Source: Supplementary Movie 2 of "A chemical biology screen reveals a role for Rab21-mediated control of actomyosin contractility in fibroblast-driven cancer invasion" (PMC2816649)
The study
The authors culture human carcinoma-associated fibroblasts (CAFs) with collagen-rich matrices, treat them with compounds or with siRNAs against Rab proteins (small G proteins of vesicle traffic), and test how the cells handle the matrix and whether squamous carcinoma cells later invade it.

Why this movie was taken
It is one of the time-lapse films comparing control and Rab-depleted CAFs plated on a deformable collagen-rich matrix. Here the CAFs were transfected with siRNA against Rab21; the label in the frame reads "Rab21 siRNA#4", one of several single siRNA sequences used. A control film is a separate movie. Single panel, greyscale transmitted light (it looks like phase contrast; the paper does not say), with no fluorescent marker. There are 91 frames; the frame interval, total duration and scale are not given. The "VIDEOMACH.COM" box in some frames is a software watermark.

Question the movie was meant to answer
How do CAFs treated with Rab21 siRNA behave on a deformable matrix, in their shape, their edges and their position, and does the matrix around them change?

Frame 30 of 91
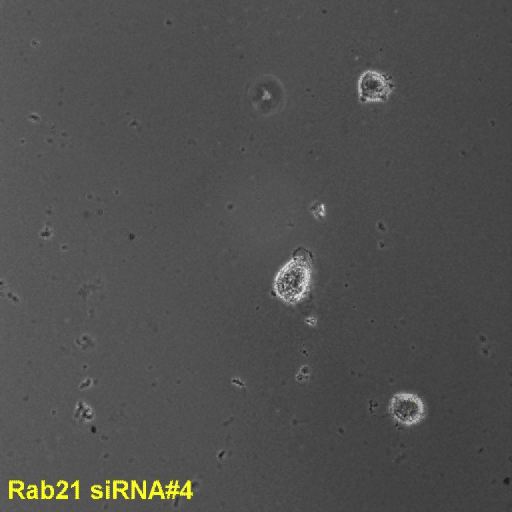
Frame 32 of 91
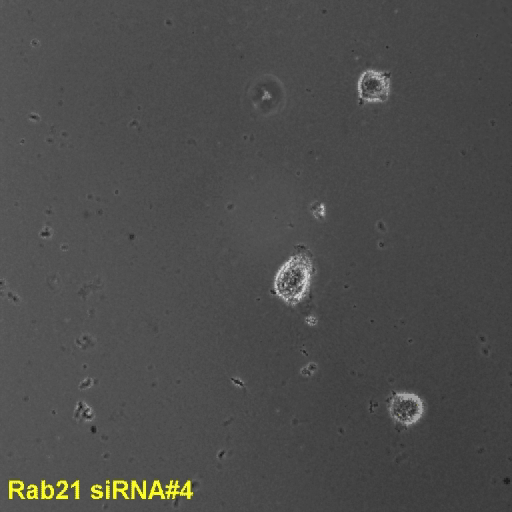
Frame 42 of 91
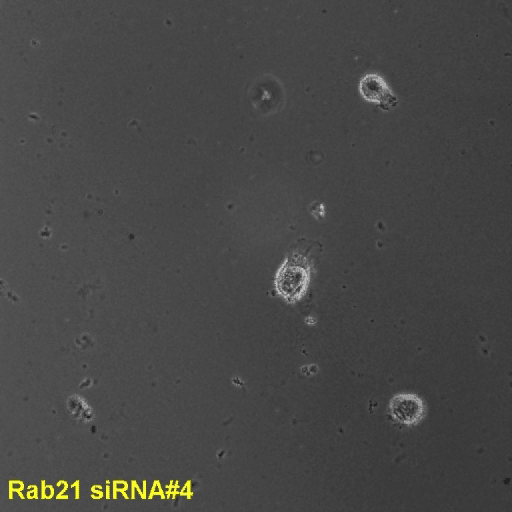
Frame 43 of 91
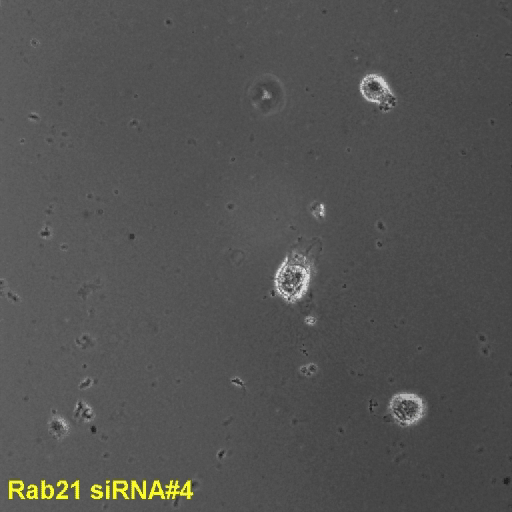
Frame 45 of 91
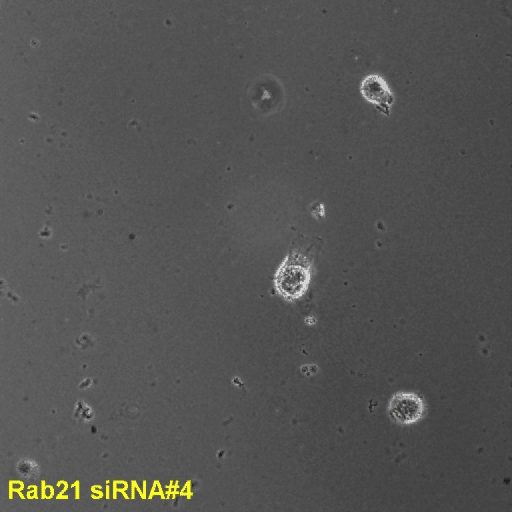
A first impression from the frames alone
Lamella expands and persists while the body becomes more compact behind it: front protrusion uncoupled from body flattening. Seen: from about frame 33 the central CAF keeps a thin sheet on one side. Over the same period the bright rim between sheet and body closes into a ring, one long flank is drawn into a taut horn reaching the sheet's corner, and by frames 83-91 the body is a scalloped compact mass set apart from that flank. The body moves only about half its diameter. Known: in a spreading fibroblast the endoplasm normally flattens into the lamella as adhesions mature, and Rab21 carries beta1 integrins. Inference: actin protrusion and some front grip survive, but the step that transmits adhesion to the cortex and lowers the body fails, or cortical contraction outcompetes it. This is more specific than 'Rab21 cells do not spread'.

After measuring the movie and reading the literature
Rab21-treated cell's front sheet pulls its matrix
In a film of three fibroblasts treated with siRNA against Rab21, the one cell that kept a thin front sheet drew the matrix ahead of and beside it towards that sheet while its body stayed compact, so its front was not mechanically idle.

What cannot be tested here comes first: whether Rab21 was lost in this cell, how tall its body is, and what a control cell does at the same stage. The control film starts with cells already spread, and only one Rab21-siRNA film exists. All statements below concern 1 of 3 cells.

A spreading fibroblast pushes out a thin sheet, grips with it, and usually lowers its body behind it. The first reader saw a Rab21-siRNA cell whose sheet persisted while its body stayed compact, and inferred that the front was uncoupled.

The shape sequence is real. A protrusion becomes a lasting sheet from about frames 26-34; a rim closes behind it, one flank becomes a straight horn, and the body is scalloped by frames 82-91. The body moves 21 px, about half its diameter. Two details need correcting. The sheet advances only until about frames 50-60, then widens. Compaction is modest and depends on the measure: the body strip goes from 40-43 px, through 49 px, to 37 px, its width is stable, and the texture area is flat. Bright-halo pixels fall 24% while the peak halo does not, so height cannot be read.

The inference is not supported, because matrix moves. Displacement above the cell grows from 0.10 px at frame 21 to 1.69 px at frame 57 and 1.87 px at frame 87; on the right it reaches 2.8 px, with 0.00 px far away. The fitted convergence point lies at the sheet. Mean inward displacement around it is 1.05 px, against -0.05 +/- 0.10 for 117 overlapping far centres.

Some measurements do not fit neatly. Matrix below the cell is not drawn in, values close to the sheet are uneven, and a tight ring around the sheet-less lower cell shows up to 0.40 px inward, although at 55-120 px neither sheet-less cell shows convergence.

My reading is ordinary one-sided spreading with a force-bearing sheet (about 70%). That the sheet causes the pull is inferred from place and timing. Force reaching the matrix without lowering the body is not excluded.

The paper says depleted cells made transient protrusions 'not usually' tied to matrix deformation, citing this film; one exception fits that wording. Its Figure 6A shows a similarly one-sided #4 cell, and adhesion was normal. The nearest paper opened, PMC6478854, shows inward matrix fields around myofibroblasts; one-sided spreading is common. What is left as new is one treated cell that deforms matrix while holding a sheet, and it may simply have escaped knockdown.

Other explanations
1. First reader's uncoupling (front survives, adhesion force not transmitted to cortex and body): about 10%. For: bright rim kept; body shortens to 37 px. Against: matrix displacement in the upper sector is 3.0 px at 55-70 px and 1.3 px at 90-110 px, and the body advances. A narrow version, force transmitted but body not lowered, is not excluded; a side view is needed.
2. Incomplete knockdown or ordinary cell-to-cell variation: 40-50%, compatible with the best explanation. For: 2 of 3 cells do not form a sheet; shapes overlap widely with control in Supplementary Figure 6B. Against: the population blot shows Rab21 lost with #4.
3. Contraction or early death giving the scalloped body: about 10-15%. For: scalloping at frames 82-91. Against: sheet and displacement persist to the end.
4. Focus, drift or compression for the matrix displacement: under 3%. Far-field scatter is 0.07-0.08 px and vectors converge from above, left and right. Halo-based statements on height stay open to optical effects.

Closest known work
Nearest opened: PMC6478854 (passages): myofibroblasts on collagen gels produce inward displacement fields that grow over hours after attachment. Same: kind of field and measurement. Differs: no Rab21, bead markers, bipolar cells. Left as new: only that 1 of 3 Rab21-siRNA-treated CAFs did this, towards a one-sided sheet.
PMC2816649 (source, passages and figures opened): same cells and siRNA; says deformation is 'not usual', so one exception does not contradict it.
PMC6310885 (passages): fibroblast spreading is often anisotropic (60% of cells) with local lamellae. Differs: glass, no Rab21, no matrix displacement in the passages read.
PMC7463699 (passages): FAK or Rack1 siRNA alters where cell mass sits in spreading Rat2 cells (FAK loss: high central body mass). Differs: other proteins, no gel displacement in the passages read.
Not opened, abstracts in search results only: PMC2764386 (protrusive behaviour generates force in early matrix contraction) and PMC2581916 (edge velocity and traction in spreading).

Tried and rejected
Texture segmentation jumped to debris at sampled frames 37-49 and 85; those rows were not used. Single-speck tracking was unreliable (specks captured by the cell, mixed signs near the sheet) and was replaced by patch correlation. Halo brightness as height: bright pixels fall but rim peak does not, so neither flattening nor rounding is claimed. The region below moved about 0.4 px away in frames 9-27 and a nearby bead about 2 px away by frames 31-34; release of an earlier pull is possible but untested. In the control the same measure finds larger displacements (75th percentile 3.3 px against 0.72 in Movie 2), partly mismatch from moving cells; this shows that it detects deformation, and is in line with the paper's statement that controls deform matrix more, but gives no per-cell comparison.

